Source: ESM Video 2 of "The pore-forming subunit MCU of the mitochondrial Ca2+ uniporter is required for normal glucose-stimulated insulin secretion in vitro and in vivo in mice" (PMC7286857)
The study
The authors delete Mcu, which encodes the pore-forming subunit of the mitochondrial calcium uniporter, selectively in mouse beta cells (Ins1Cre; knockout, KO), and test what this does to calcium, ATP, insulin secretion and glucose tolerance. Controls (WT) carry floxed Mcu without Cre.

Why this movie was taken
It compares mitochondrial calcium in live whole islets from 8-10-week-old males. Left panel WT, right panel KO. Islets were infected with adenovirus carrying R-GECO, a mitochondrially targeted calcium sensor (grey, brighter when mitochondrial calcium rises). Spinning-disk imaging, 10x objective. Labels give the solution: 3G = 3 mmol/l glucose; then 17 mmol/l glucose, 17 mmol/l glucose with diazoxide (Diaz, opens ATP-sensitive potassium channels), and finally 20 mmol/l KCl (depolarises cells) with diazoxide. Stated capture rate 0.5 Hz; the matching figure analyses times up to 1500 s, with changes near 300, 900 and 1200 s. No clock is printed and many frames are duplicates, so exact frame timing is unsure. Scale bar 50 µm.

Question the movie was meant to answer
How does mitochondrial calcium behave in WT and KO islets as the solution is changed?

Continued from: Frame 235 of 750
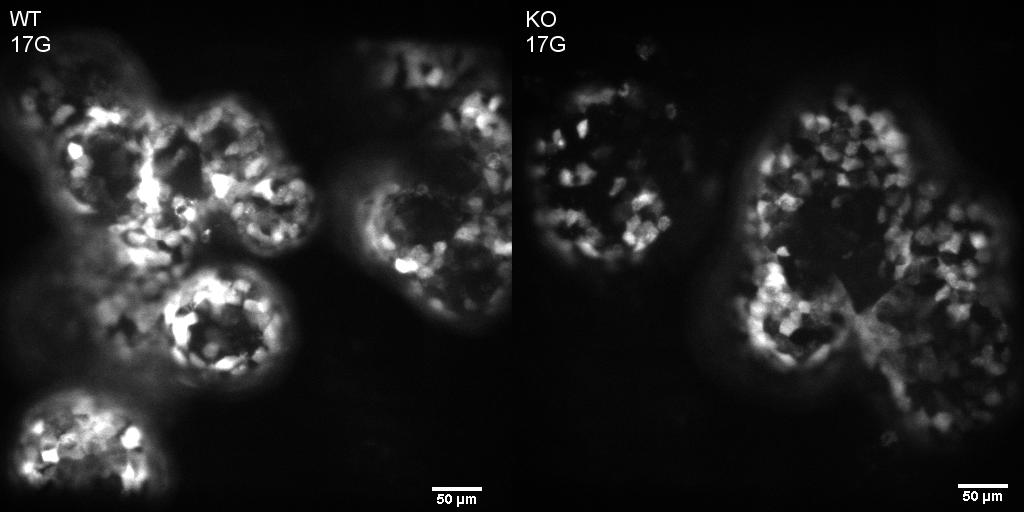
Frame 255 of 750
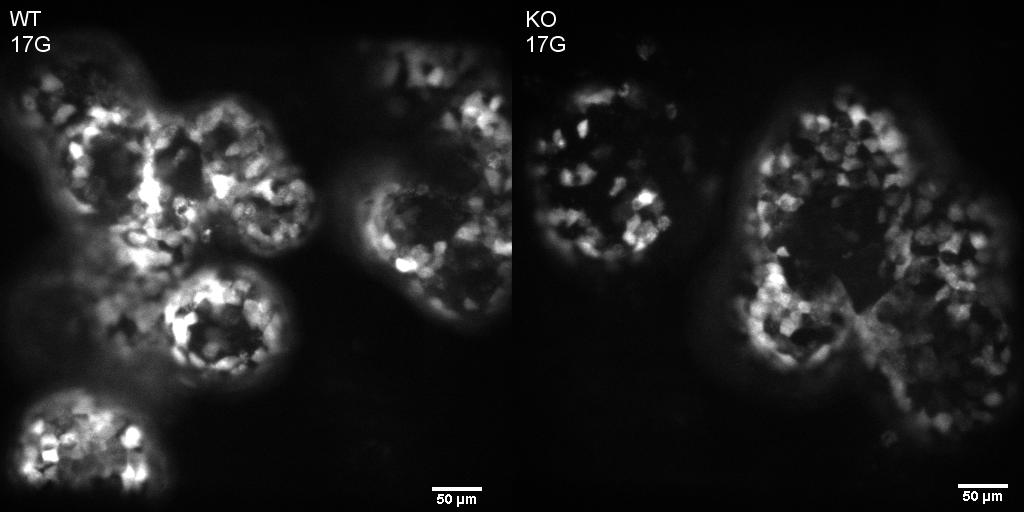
Both genotypes remain on the 17 mmol/l glucose plateau, with individual cells still shifting their own calcium balance. In WT, most groups stay loaded while R-GECO eases further in the round islet and in the small lobe, by about a tenth, which fits either bleaching or a slow settling of matrix calcium. A bright cell on the outer flank of the upper-left lobe starts to dim more than its neighbours, so its calcium entry has probably fallen, letting sodium–calcium exchange outpace uptake. The strongly loaded cells of the lower-left islet largely hold.

In the smaller KO islet, one cell in the lower-right cluster, where a cell flared earlier, brightens gradually and stays bright while adjacent cells change little. In the upper part of the large KO islet, a few single cells also climb by half or less while their surroundings fade. Rises confined to scattered cells are hard to explain by focus or a shared pH change. They suggest that these cells can still load calcium, whether through residual Mcu, another route, or because some are not beta cells. The large KO islet's lower lobe keeps easing, and no whole KO group joins.

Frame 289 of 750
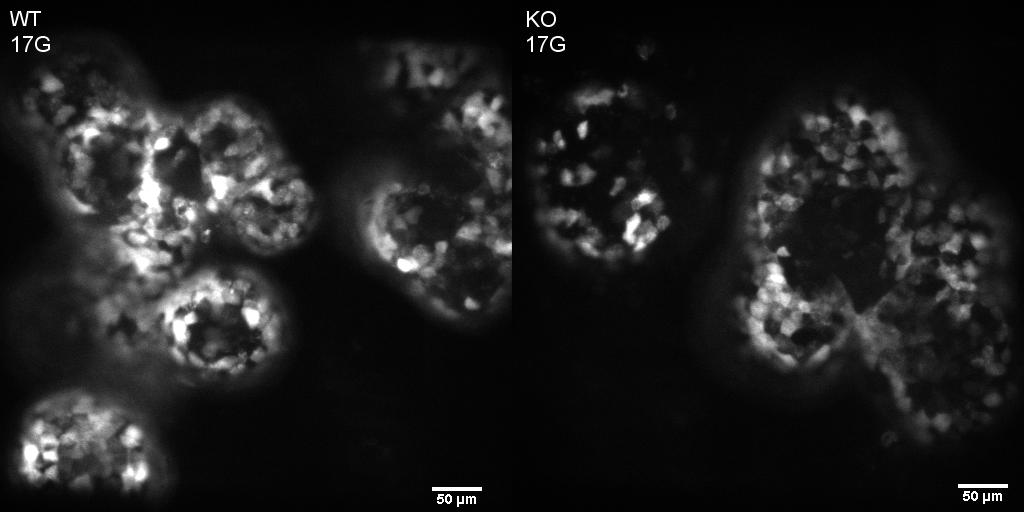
Single WT cells keep renewing their mitochondrial calcium load while their islets drift gently down on the glucose plateau. On the right flank of the round islet, one cell climbs gradually and stays bright as much of the upper rim fades. In the lower-left islet, an outer-left cell brightens more abruptly and holds, while the strongly loaded cell beside it and the right-flank cell both ease. These opposite changes within one islet cannot come from bleaching alone. Calcium entry has probably risen in some cells and fallen in others, shifting the balance between MCU uptake and sodium–calcium extrusion. The lack of spread suggests that gap junctions are not bringing all the cells' matrix calcium into step.

In KO, cells in the smaller islet's lower-right cluster also diverge: the previously brightest one dims slightly as a neighbour gains signal. A local calcium load is more likely than a shared pH change, although its route remains unknown. The large KO islet recruits no new group, and its lower lobe eases slightly.

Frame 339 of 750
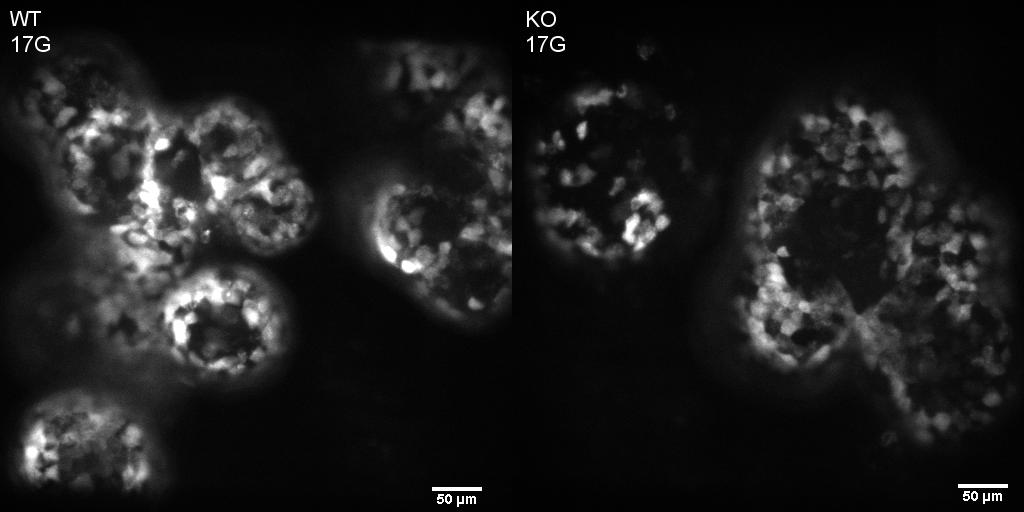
The lower-left WT islet unloads its mitochondria as a group: its signal falls by about a quarter across the islet, far more than the few per cent lost by other islets, so bleaching cannot explain it. Calcium entry into these coupled cells has probably dropped together, letting sodium–calcium exchange outpace MCU uptake. Single cells still depart from the trend: on the left rim, the cell that was brightest dims while cells directly above it brighten for part of this stretch, then ease.

Other WT groups show mainly single-cell turnover. In the right-edge islet, a cell beside the persistently bright one on the lower-left rim brightens midway and stays bright. In the round islet, the right-flank cell that had climbed earlier now fades while cells just above it gain signal. Neighbour-to-neighbour timing could reflect gap-junction current, but could equally be chance.

In KO, signal in the smaller islet's lower-right cluster evens out as the brightest cells ease and neighbours gain. The large islet recruits no new group and fades gently, so its response is not building up late.

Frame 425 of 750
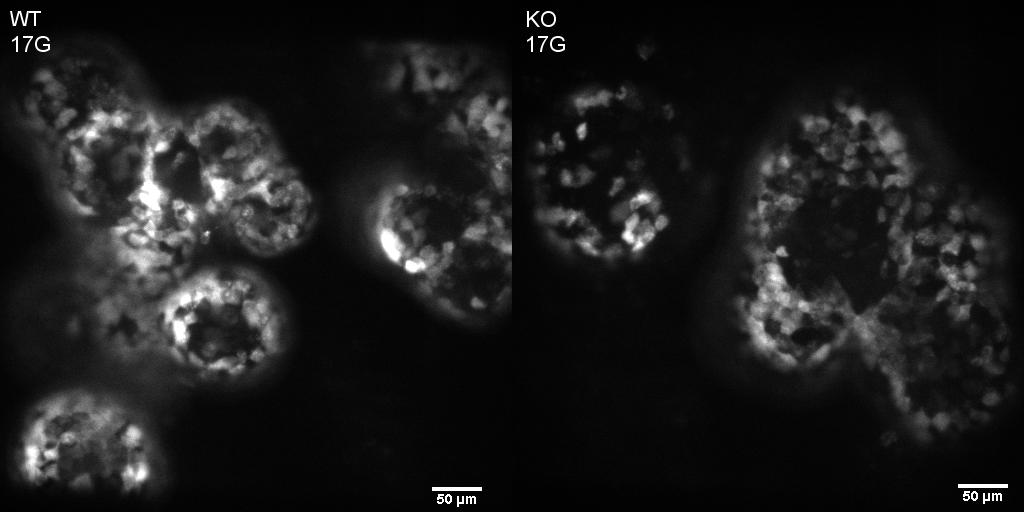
WT mitochondrial calcium shows a second, islet-wide wave. In the lower-left islet, which had unloaded together, most labelled cells brighten again over roughly 100 s, by about a fifth, and are easing by the end of this stretch; the right-flank cell that had been fading recovers with them. Part of the far upper-left tissue rises at much the same time. A shared fall and recovery cannot be bleaching. It fits a slow oscillation in which gap-junction-coupled beta cells raise and lower calcium entry together and MCU uptake follows, as slow calcium oscillations are known from isolated islets. Cytosolic calcium was not recorded here, so that link is an inference.

Other WT islets do not join: the round islet and small lobe decline by about a tenth, and a bright cell at the top of the central band dims steadily. In the right-edge islet, the bright left-rim cell gains further.

KO islets show no such wave and mostly fade gently; in the smaller islet, the lower-right cluster dims overall while one of its lower cells stays bright. With only a few islets, absence of a wave in KO says little about Mcu. Diazoxide should test how much of either genotype's signal depends on continued electrical calcium entry.

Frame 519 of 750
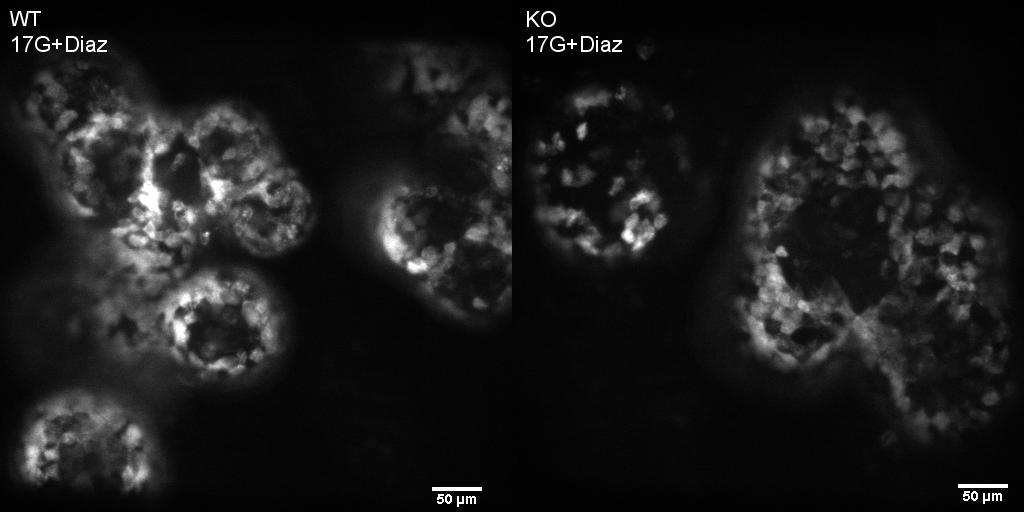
Diazoxide should uncouple glucose metabolism from electrical activity: it opens ATP-sensitive potassium channels, repolarises beta cells and cuts calcium entry while glucose stays high. The label changes partway through this stretch, yet for about 100 s neither genotype shows a distinct response, as expected if the drug takes as long to reach and act on the islets as high glucose did.

Only at the end do both begin to unload together. In the right-edge WT islet, the brightest left-rim cell stays loaded long after the switch, then dims clearly, as does the cell below it; the round islet and central band lose a few per cent. Separate KO islets start down at the same moment and by a similar 2–3%. This shared onset fits sodium–calcium exchange emptying the matrix as electrical calcium entry falls, in KO as well as WT.

The lower-left WT islet is also dimmer, but most of that loss came before the label changed, as its slow wave ended, so it is not a drug effect. The small lobe likewise rose and fell across the switch on its own schedule.

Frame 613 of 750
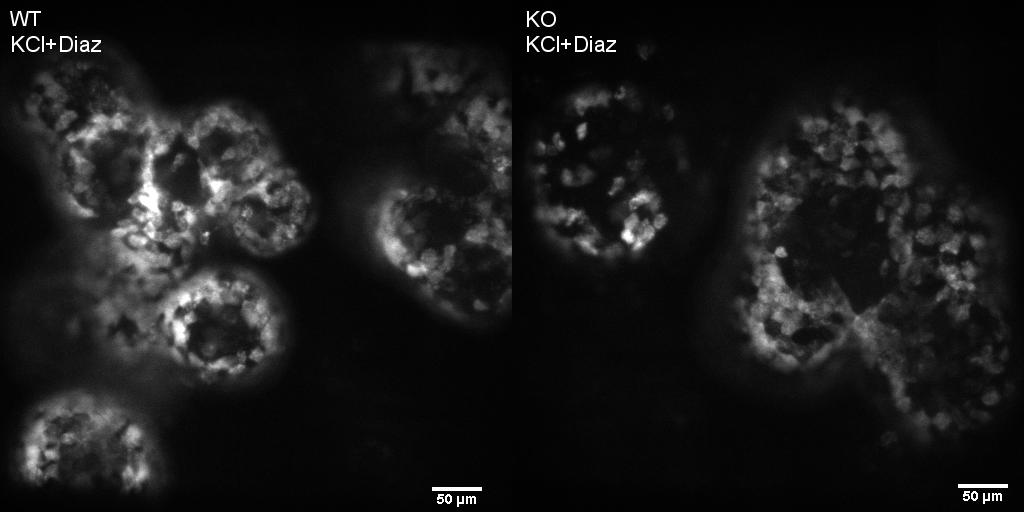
Under diazoxide, mitochondria in both genotypes give up part of their calcium signal over the first half of this stretch and then level off. In the right-edge WT islet, the left-rim patch and the cell below it dim most, and the islet as a whole loses more than a tenth. In KO, the large islet and its right-hand neighbour lose about 8% nearly uniformly, on top of the small drop already begun, and the smaller islet about 4%. Most other WT groups change by only 0–3%.

A fall that slows to a plateau in separate islets fits a matrix emptying through sodium–calcium exchange toward a new balance, now that open ATP-sensitive potassium channels limit calcium entry. Bleaching would not start and stop this way. Part of the KO signal gained in glucose therefore depended on continued electrical entry, as a calcium load would, although a matching shift in matrix pH could look alike. The signal that remains in both genotypes may reflect sensor level, pH or calcium still held.

The label has just changed to KCl, which should depolarise cells despite open potassium channels, but neither genotype shows a clear rise yet. Solution exchange probably lags, as it did before.

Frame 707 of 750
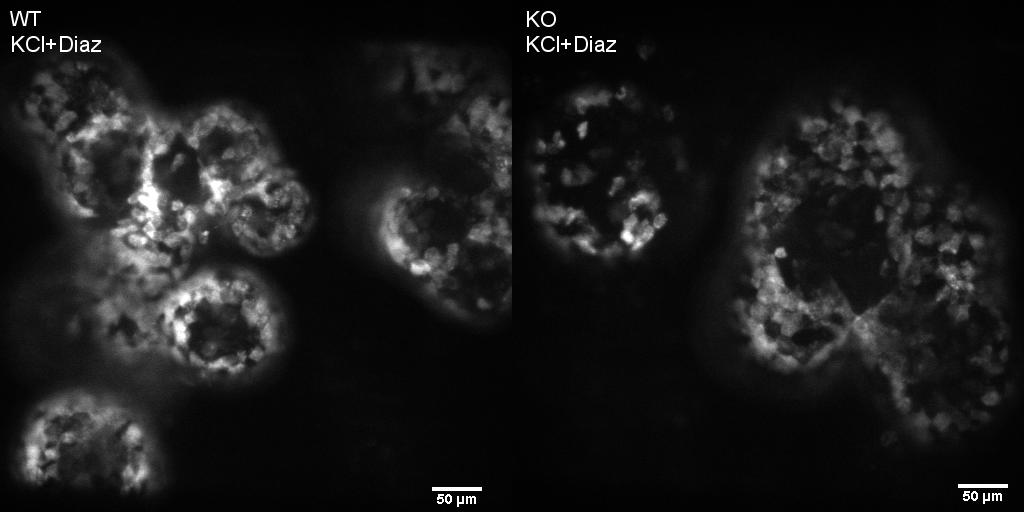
KCl now begins to raise the mitochondrial calcium signal in both genotypes, slowly and modestly. With potassium channels held open by diazoxide, 20 mmol/l KCl should shift the membrane to a steady, moderately depolarised voltage and open some voltage-gated calcium channels. For more than 100 s after the label changes, R-GECO stays flat everywhere, a lag like those after glucose and diazoxide, so slow solution exchange is the likeliest reason. Then nearly all WT islets and the KO islets turn upward together, gaining about 2–5% by the end of this stretch.

A simultaneous start in separate islets of both genotypes differs from the staggered glucose response. It is what an imposed depolarisation would produce, because no cell has to cross its own metabolic threshold. The rise is small beside the glucose response, perhaps because much of the earlier load was never lost, R-GECO is near its upper range in the brightest cells, or calcium entry is weak so far. Red GECO sensors of ordinary affinity are poorly suited to high matrix calcium (PMC4214425). KO rises as much as WT, so this step shows no defect, though a shared focus or pH shift could contribute.

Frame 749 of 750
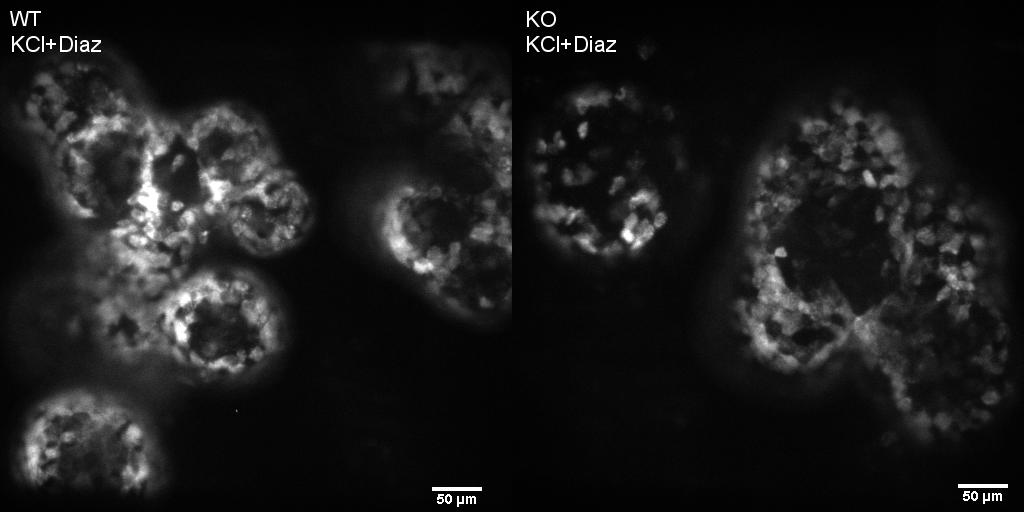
The KCl response keeps growing to the end in both genotypes. WT groups gain another 1–4% and KO islets 3–6%; since the upturn began, most WT groups have risen by about 4–8% and KO islets by about 4–12%, with the smaller KO islet least. The rise spans most labelled cells and has not levelled off, so calcium entry through voltage-gated channels is probably still increasing and loading the matrix faster than sodium–calcium exchange empties it. The right-edge WT islet slides slightly sideways here, so brightness of its single cells is less reliable.

One KO cell stands out: on the inner edge of the large islet's upper right flank, a cell creeps up and then more than doubles over the last frames, far beyond its neighbours. Its matrix is probably loading strongly, perhaps because it kept Mcu, is not a beta cell or uses another route. The movie ends before showing whether the load lasts.

Overall, the genotypes differ most in timing at the glucose step, when the first WT groups lead. Measured from just before the rise, large KO islets gain about as much as WT. The KCl step reveals no KO deficit, but the movie stops while it is still developing.

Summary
Glucose metabolism closes ATP-sensitive potassium channels in beta cells, which depolarise and admit calcium. Mitochondria take up some of it, classically through MCU, and sodium–calcium exchange returns it. No clock is printed, but at 2 s per frame the labels change at round times: 17 mmol/l glucose at frame 61 (120 s), diazoxide at 451 (900 s) and KCl at 601 (1200 s). Islets answer each label about 100–200 s late, as also seen in the paper's cytosolic calcium movie.

In 3 mmol/l glucose R-GECO faded without islet-wide activity, though one WT and two KO cells loaded alone. The whole KO field then dimmed by a further third (frames 61–129), in lockstep across separate islets, so probably a recording effect. WT groups loaded from about frame 150, the last islet near frame 205. The large KO islet loaded from about frame 170 and the small one from about 205. Both genotypes then declined slowly, while one WT islet unloaded and reloaded as a group (frames 289–425). Diazoxide lowered the signal in both from about frame 505 to 560, and KCl raised both slowly from about frame 670 to the end.

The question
Mitochondrial calcium signal rises with glucose in both genotypes. Measured from the level just before the rise, WT groups reach about 1.8–2.4 times and the large KO islets about 2.1–2.2 times; the small KO islet reaches about 1.5. Measured from the first frames, the KO gain looks smaller because the KO field had dimmed. WT starts about 20–40 s sooner in its earliest groups, but its latest islet responds after the large KO islets. Diazoxide removes about 6–11% in KO and 1–18% in WT, most in one islet. KCl adds about 4–12% in KO and 1–8% in WT. This movie therefore shows neither abolished uptake nor a secure reduction. Few islets, uneven expression, saturated WT cells, illumination drift, matrix pH and unmeasured cytosolic calcium limit it; normalised traces from many islets are needed.

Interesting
1. KO cells load in groups, fall in diazoxide and rise in KCl (frames 170–749), as a calcium signal would. Residual MCU, non-beta cells, another uptake route or matrix alkalinisation could explain this. I am confident of the changes, unsure of their cause. Test with a recombination reporter, a calcium-insensitive pH sensor, cytosolic calcium imaging and an MCU blocker.

2. WT islets load at staggered times, single cells then diverge, yet one islet falls by a quarter and recovers by a fifth almost as a unit (frames 289–425). Coupling may synchronise some islets on slow time scales without equalising every cell's load. I am confident of both patterns, not of their origin. Image cytosolic and matrix calcium together, with and without a gap-junction blocker.

3. Much of the signal persists in diazoxide, and the KCl rise is small and unfinished (frames 560–749). Mitochondria may retain calcium, or alkalinity or a nearly saturated sensor may hide change; ordinary red GECO sensors suit high matrix calcium poorly (PMC4214425). I am fairly sure of the persistence and unsure of its cause. Use a low-affinity sensor, monitor pH, block sodium–calcium exchange, and record KCl for longer, also at low glucose.

